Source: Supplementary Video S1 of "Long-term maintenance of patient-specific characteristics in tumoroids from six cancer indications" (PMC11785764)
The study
The authors test a serum-free medium (OncoPro) for deriving and culturing tumoroids, which are patient-derived cancer cells cultured as 3D multicellular structures, from several cancer types. They also test whether such cultures can be genetically engineered and used in cytotoxicity assays.

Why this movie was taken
It documents an engineered reporter line, HuCo1044-GFP, made from a human colorectal cancer tumoroid line by lentiviral transduction with EmGFP under the EF1a promoter, followed by blasticidin selection. The line was dissociated and seeded in suspension culture in OncoPro medium in a black-walled 96-well plate. No immune cells or drug treatment are mentioned for this movie. Single panel showing a whole well: green is GFP in the tumoroid cells, over a grey transmitted-light image. Images were taken every 4 h; the printed clock runs from 4 to 168 h. Scale bar 800 µm. The authors note that artifacts at lower right during the first 48 h are bubbles at the liquid surface.

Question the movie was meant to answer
What do the dissociated GFP-expressing cells do over a week in suspension culture, and how do the size, number and distribution of the green objects and the GFP signal behave over time?

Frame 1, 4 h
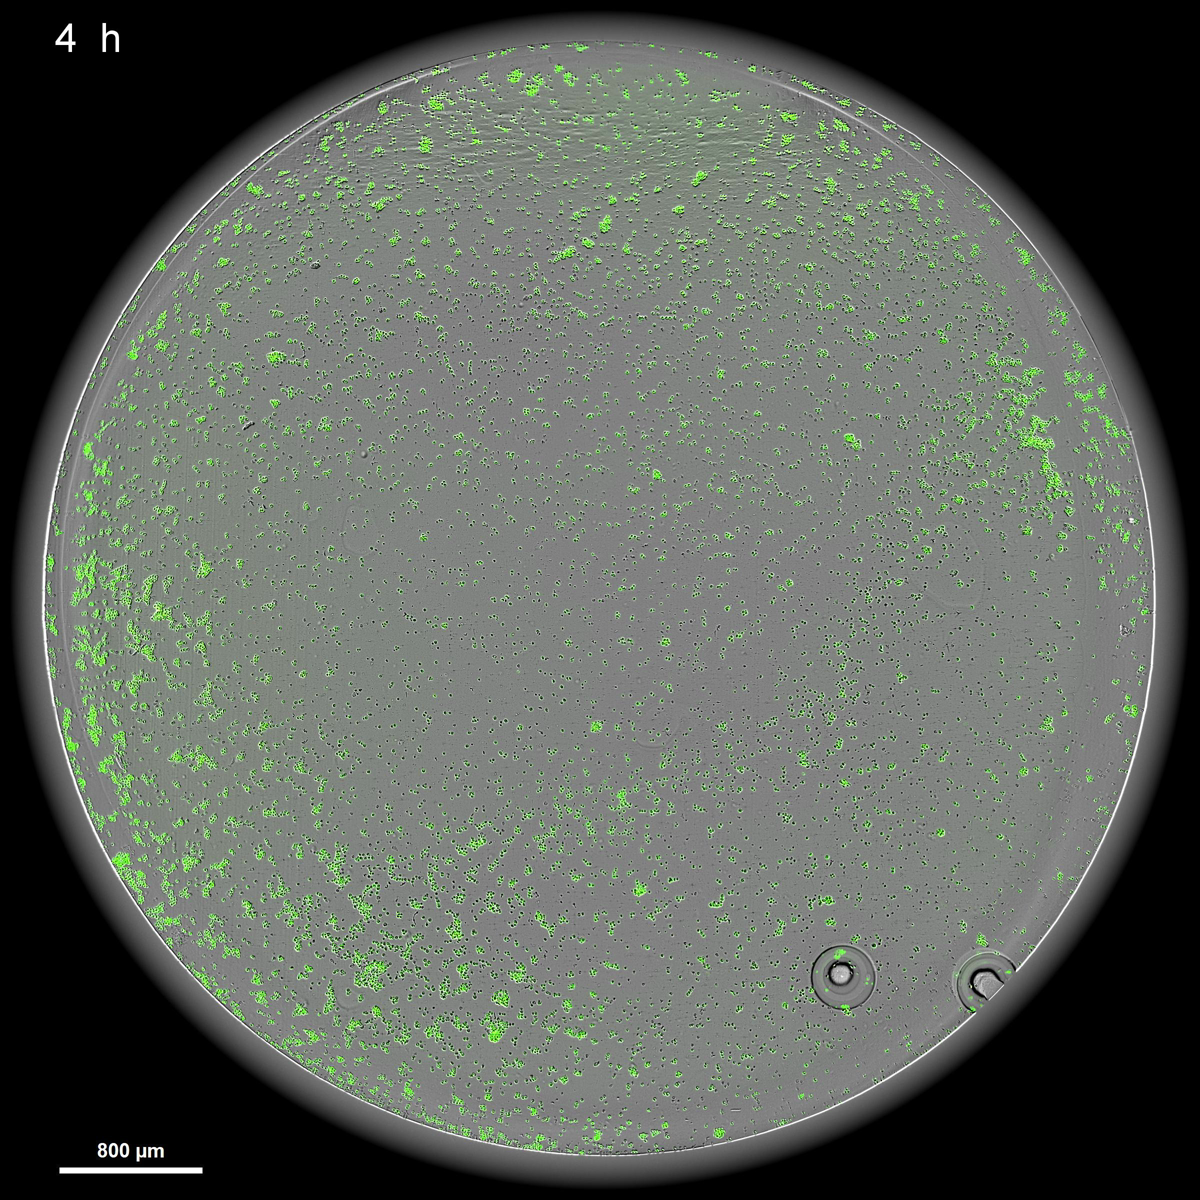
These are colorectal cancer cells dissociated from a patient-derived tumoroid line and left to rebuild multicellular structures in serum-free suspension culture. In other epithelial tumour cultures, detached cells re-form contacts through E-cadherin, which couples to the contractile actin cortex and compacts loose aggregates into spheroids. Cells that restore contacts and receive growth signals tend to survive and divide, while isolated ones risk anoikis, death from lost attachment. Each cell carries EmGFP driven by EF1a, a broadly active promoter, so the signal marks engineered tumour cells and depends on their number, their expression and how thickly they are stacked. The week ahead tests whether this line regrows and keeps expressing its reporter; with no immune cells or drug mentioned, it shows baseline behaviour.

At 4 h the population has settled but is still largely dispersed: thousands of single cells, doublets and small groups lie across the well floor. Larger groups are loose and irregular, with individual round cells still distinguishable, so they look like cells in contact rather than compacted tumoroids. Some may be incompletely dissociated fragments. Cells are denser toward much of the periphery and sparse centrally, probably from swirling and settling at seeding, which gives peripheral cells more neighbours to join. GFP is already present in most cells, as expected after blasticidin selection.

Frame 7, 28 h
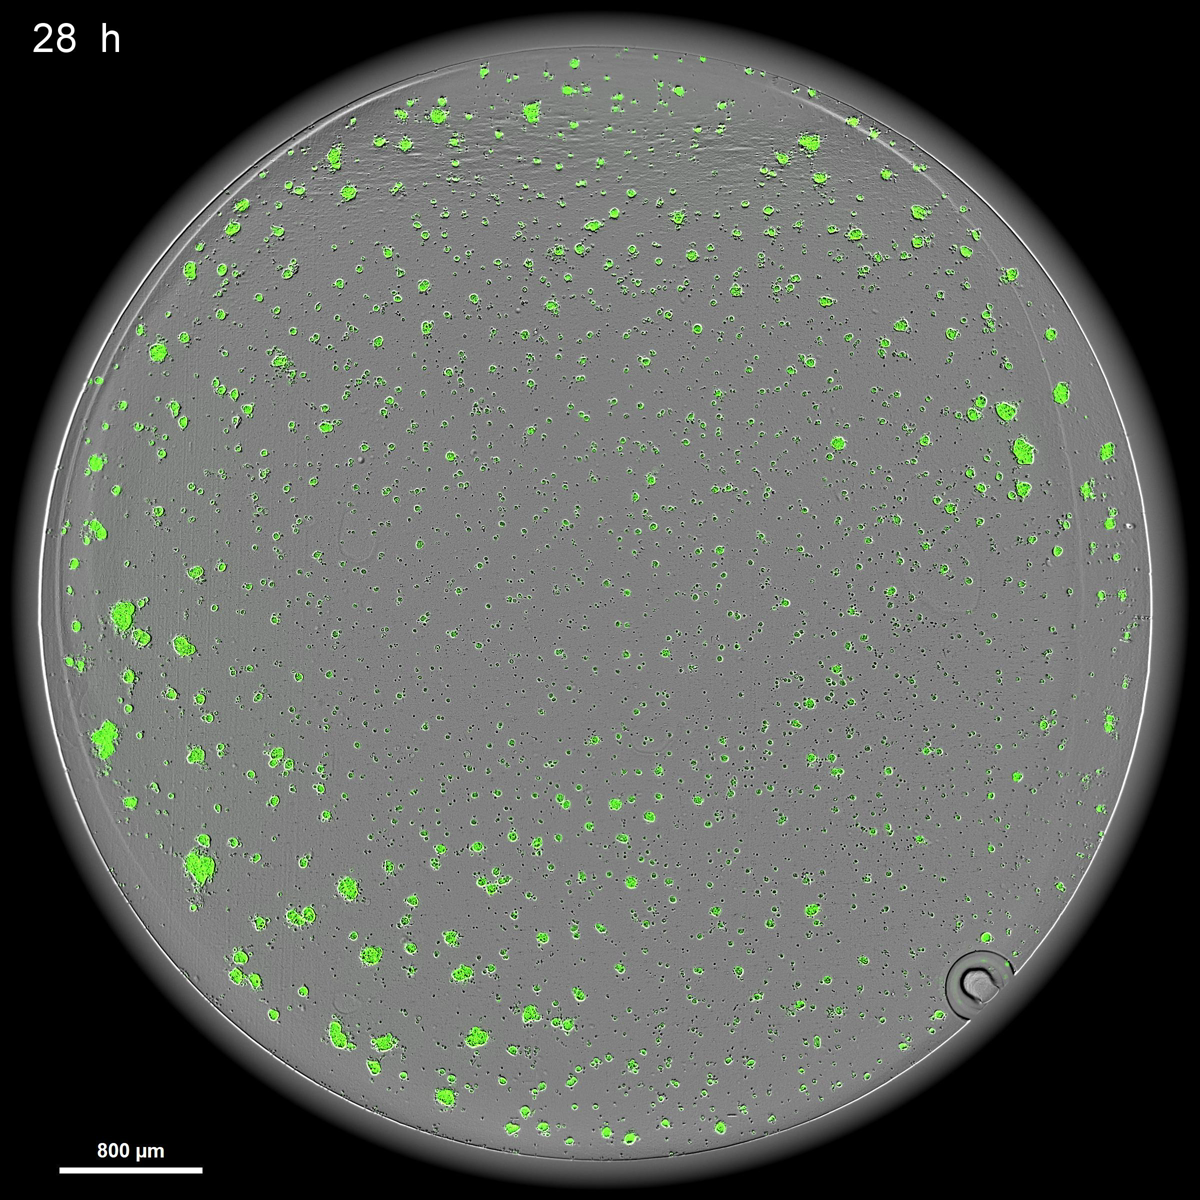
The tumour cells have reassembled into multicellular aggregates, mainly by joining existing neighbours rather than by dividing. The number of separate GFP objects falls by about a third between 4 and 8 h and by nearly half by 12 h, too fast for proliferation to explain: the crowded peripheral lawn gathers into discrete clumps, leaves bare floor between them and draws away from the well wall. Settling, drift and cell movement probably bring cells together, and cadherin adhesion probably holds them.

From 12 to 28 h the change is slower. Elongated, ragged clumps shorten and round up, and many gain smoother, brighter edges, consistent with cortical actomyosin tension compacting them. The largest reach roughly 200 µm but stay lobed, so compaction is incomplete. Local density sets size, as the first note anticipated: the biggest form in the crowded periphery, while central cells remain single or in small groups.

GFP cover shrinks by about 40% to a minimum near 20 h while looking more solid within clusters, which fits cells stacking in depth and need not mean cell loss. By 28 h it has turned slightly upward, mostly in small clusters, perhaps the first sign of growth; in mammary lines, growth likewise follows aggregation and compaction (PMC6361217). Small, dim bodies remaining between clusters may be unincorporated or dying cells; this movie has no death marker to distinguish them.

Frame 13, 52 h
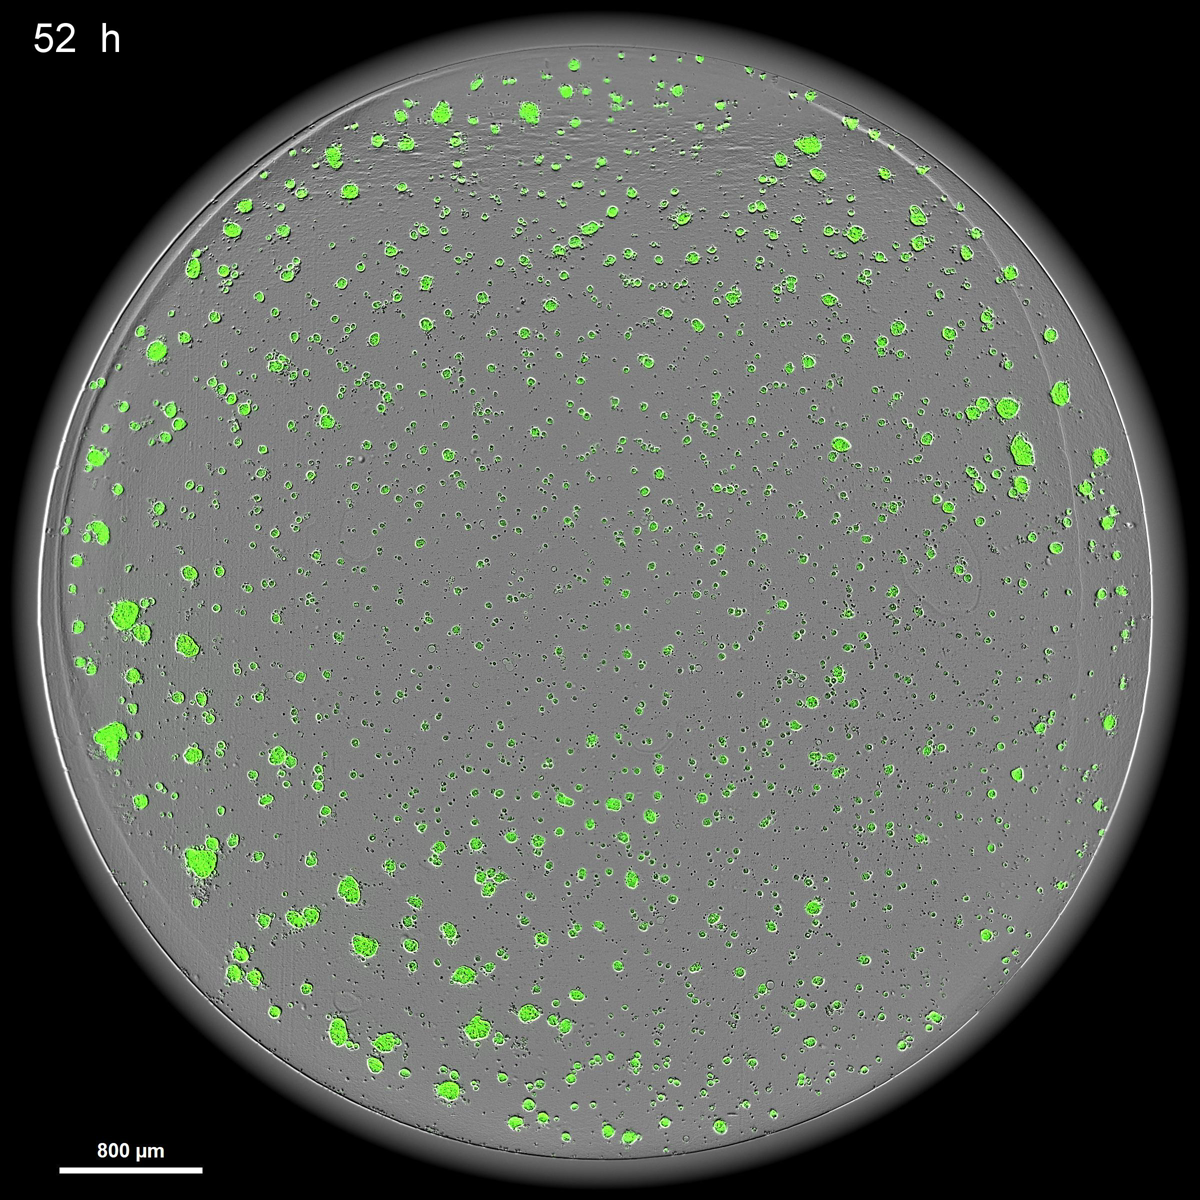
The aggregates have shifted from assembling to consolidating and, probably, growing. Most tumoroids can be matched to the same clumps at 28 h and have barely moved, yet many small and mid-sized ones are modestly wider, including isolated ones toward the centre with no large neighbour to absorb. Slow, steady enlargement in place over 24 h suits division inside the clusters better than the early rapid merging, though flattening or capture of nearby single cells could contribute. A few touching neighbours still fuse, such as a pair near the upper rim.

Compaction continues alongside: outlines smooth and bright rims sharpen as cells probably tighten their junctions under cortical tension. The largest peripheral aggregates remain lobed or angular, perhaps because they began as several merged clumps and must rearrange more cells to round up.

GFP persists across the population and fills more of the individual clusters, consistent with added or thicker cell mass; it does not by itself show higher expression per cell. Small dim bodies remain between the tumoroids, so not every seeded cell has joined or started a growing structure.

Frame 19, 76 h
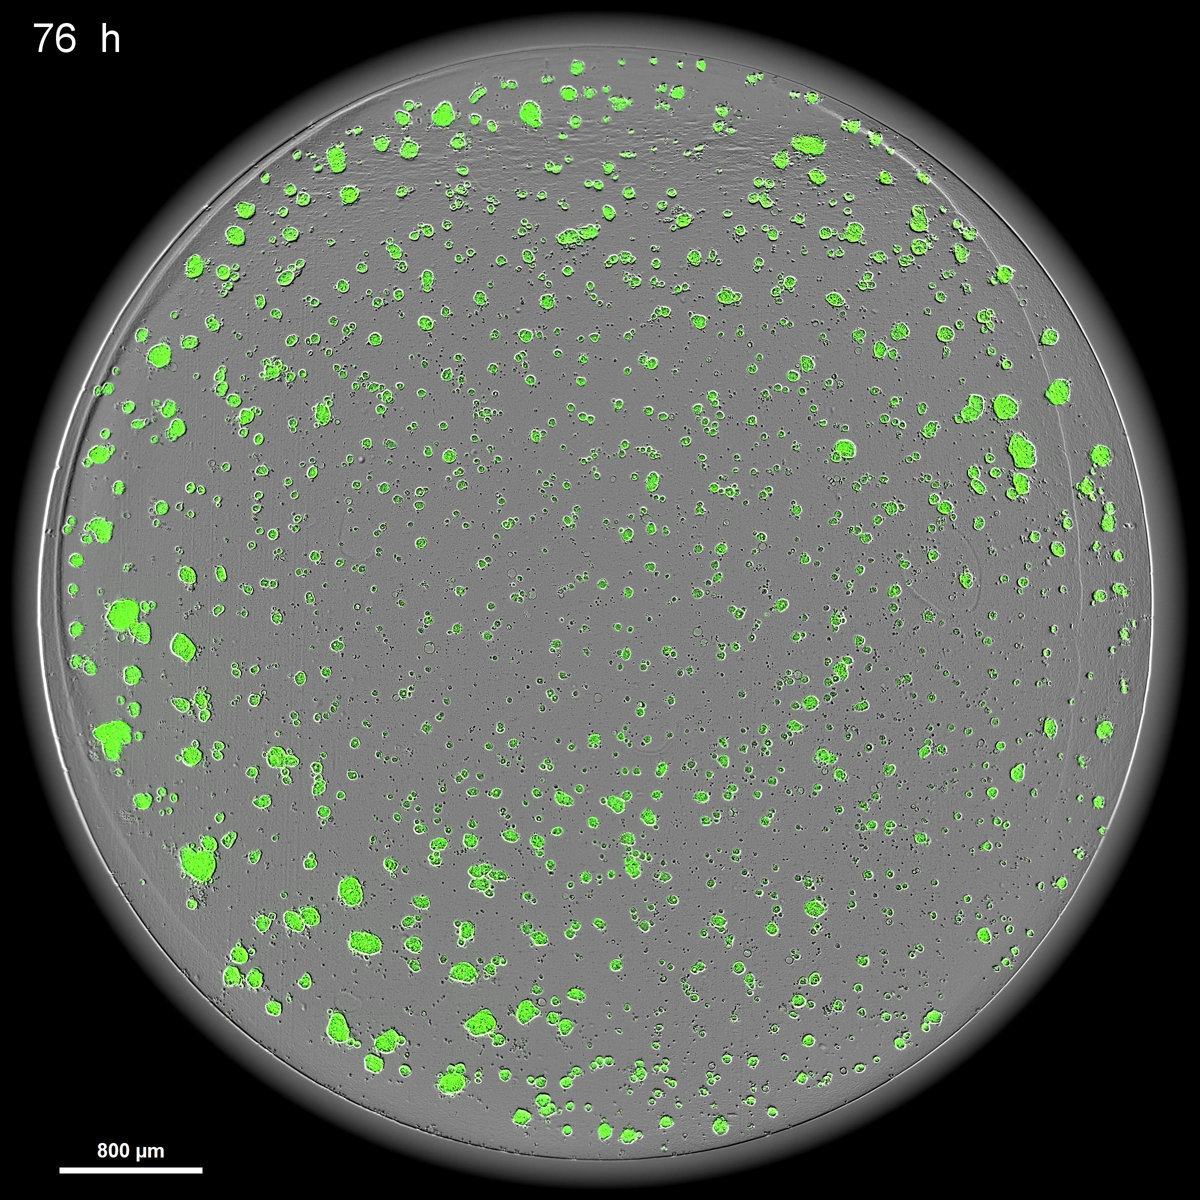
The tumoroids keep growing, and proliferation now looks like the main driver. Widening is gradual across the 24 h, without the burst of merging seen at the start: well-separated tumoroids typically gain about a sixth in diameter, or some 60% in volume if roughly spherical. Small clusters near the centre widen at least as much as large ones, so a large starting aggregate is not required for growth. Division is still inferred, since single mitoses cannot be resolved.

Fusion adds to size locally. A tumoroid in the inner right region becomes larger and rounder partly because a smaller neighbour, lying just beside it at 52 h, is now pressed into its flank. Several small neighbours beside the large right-hand tumoroids join into one lobed body. Near the upper rim, two tumoroids merge by 64 h into one elongated body, which then abuts a third while a waist persists between them. Other touching pairs at lower left also stay distinct all day, probably because compacted tumoroids must remodel cortical tension and junctions before their cells can intermix.

Larger lower-left tumoroids fill out and smooth, while the most lobed ones stay irregular. GFP persists across the growing structures, with no obvious non-expressing population taking over. Small dim bodies between them remain, probably arrested or dead cells.

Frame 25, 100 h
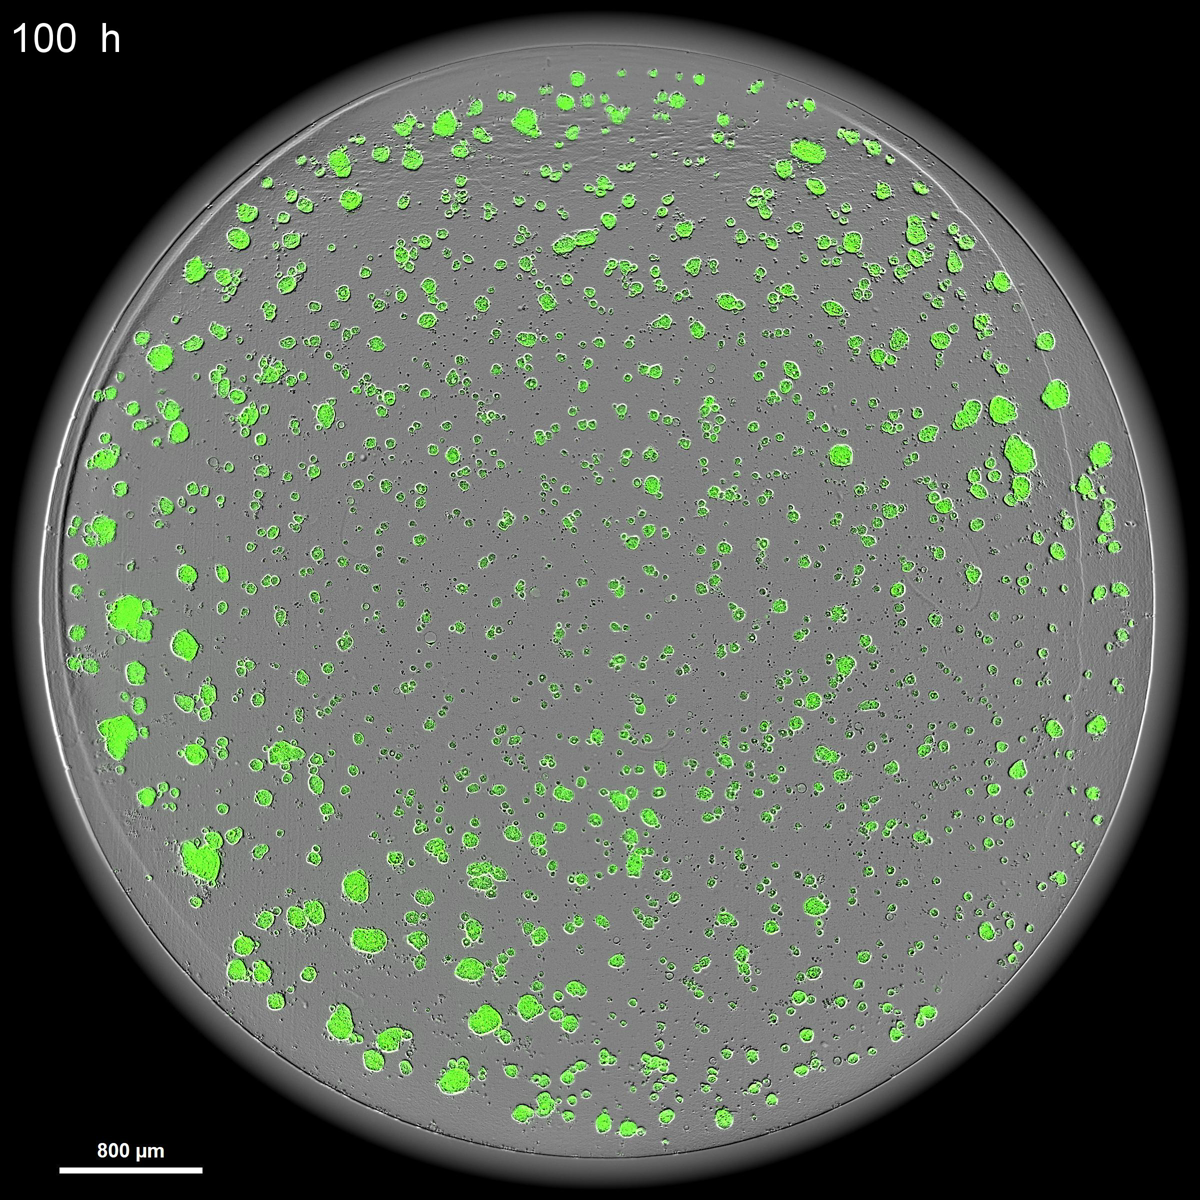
The tumoroids continue steady growth, and the population is displaced inward as a group partway through. Separated and central structures gain roughly 14% in diameter over 24 h, slightly less than in the previous day and with no sudden jump in width, which fits continued division. The largest peripheral tumoroids widen by only about 10%, but in a roughly spherical body that still means about a third more volume. At roughly 200 to 270 µm across, they are probably still small enough for oxygen and nutrients to reach most cells.

Between 88 and 92 h, upper-rim tumoroids move about 45 µm toward the centre, lower-rim ones about 20 µm and those at the sides 10 µm or less, keeping their neighbour arrangement; before and after, they hardly move. A single shared step is unlike independent cell migration. It could reflect plate handling, or slipping of a soft layer that the tumoroids share.

Merging remains selective. A lobed group in the lower-left interior draws together into one elongated body, and some scattered small clusters gather into contact, whereas adjoining tumoroids nearer the rim keep a visible boundary. Adhesion therefore seems to come faster than the cell rearrangement needed to fuse. The biggest bodies stay lobed, and GFP persists throughout, arguing against widespread reporter silencing.

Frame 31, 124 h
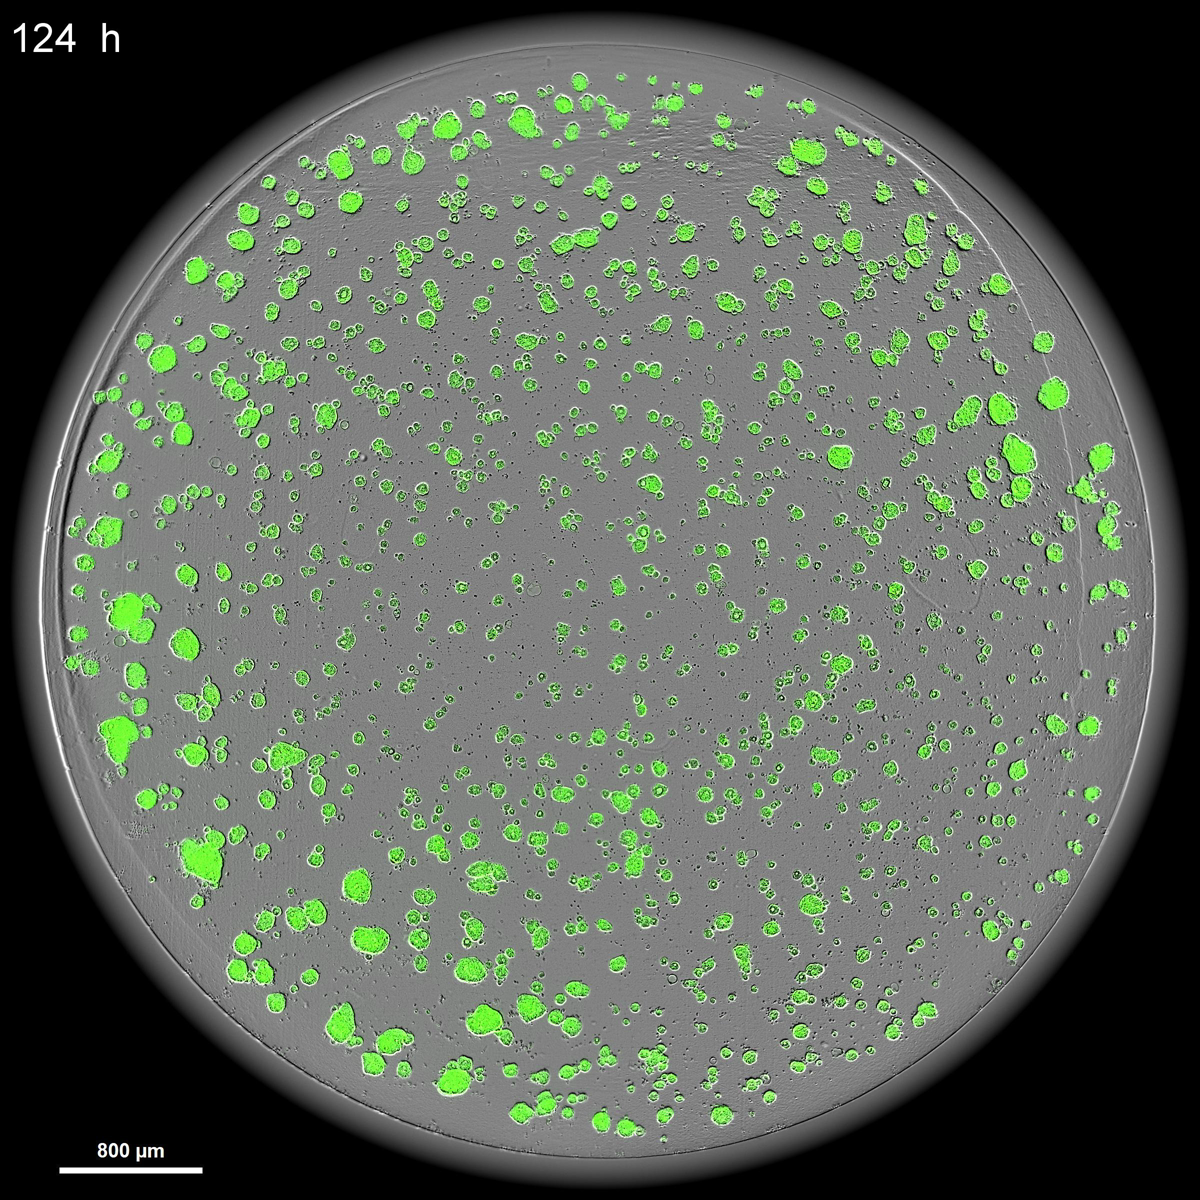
The tumoroids keep enlarging individually, more slowly than before, and their growth now pushes neighbours into contact. Most can be matched one-to-one with those at 100 h, and separated ones are about 11% wider with no abrupt step, or roughly a third more volume if near-spherical. This fits continued division at a falling rate of widening, though modest flattening could also widen them. Their positions hardly change.

New contacts form more often than in the previous day, because widening bodies meet across narrowing gaps; beside the right rim, for example, several small tumoroids become one touching stack. Contact seldom leads to a single rounded body within the day, however: small clusters sit together like beads, and pairs that already touch, such as one in the lower-left interior, keep a visible boundary. The limiting step therefore seems to be cell rearrangement after contact rather than lack of encounters. The largest peripheral bodies remain lobed, so their early merging history is still written in their shape, probably because established junctions resist rearrangement.

GFP persists across the population almost a week after seeding, consistent with stable reporter expression. Its patchiness in some small tumoroids could reflect uneven expression, thickness or focus, so it is not evidence of silencing or dying cores.

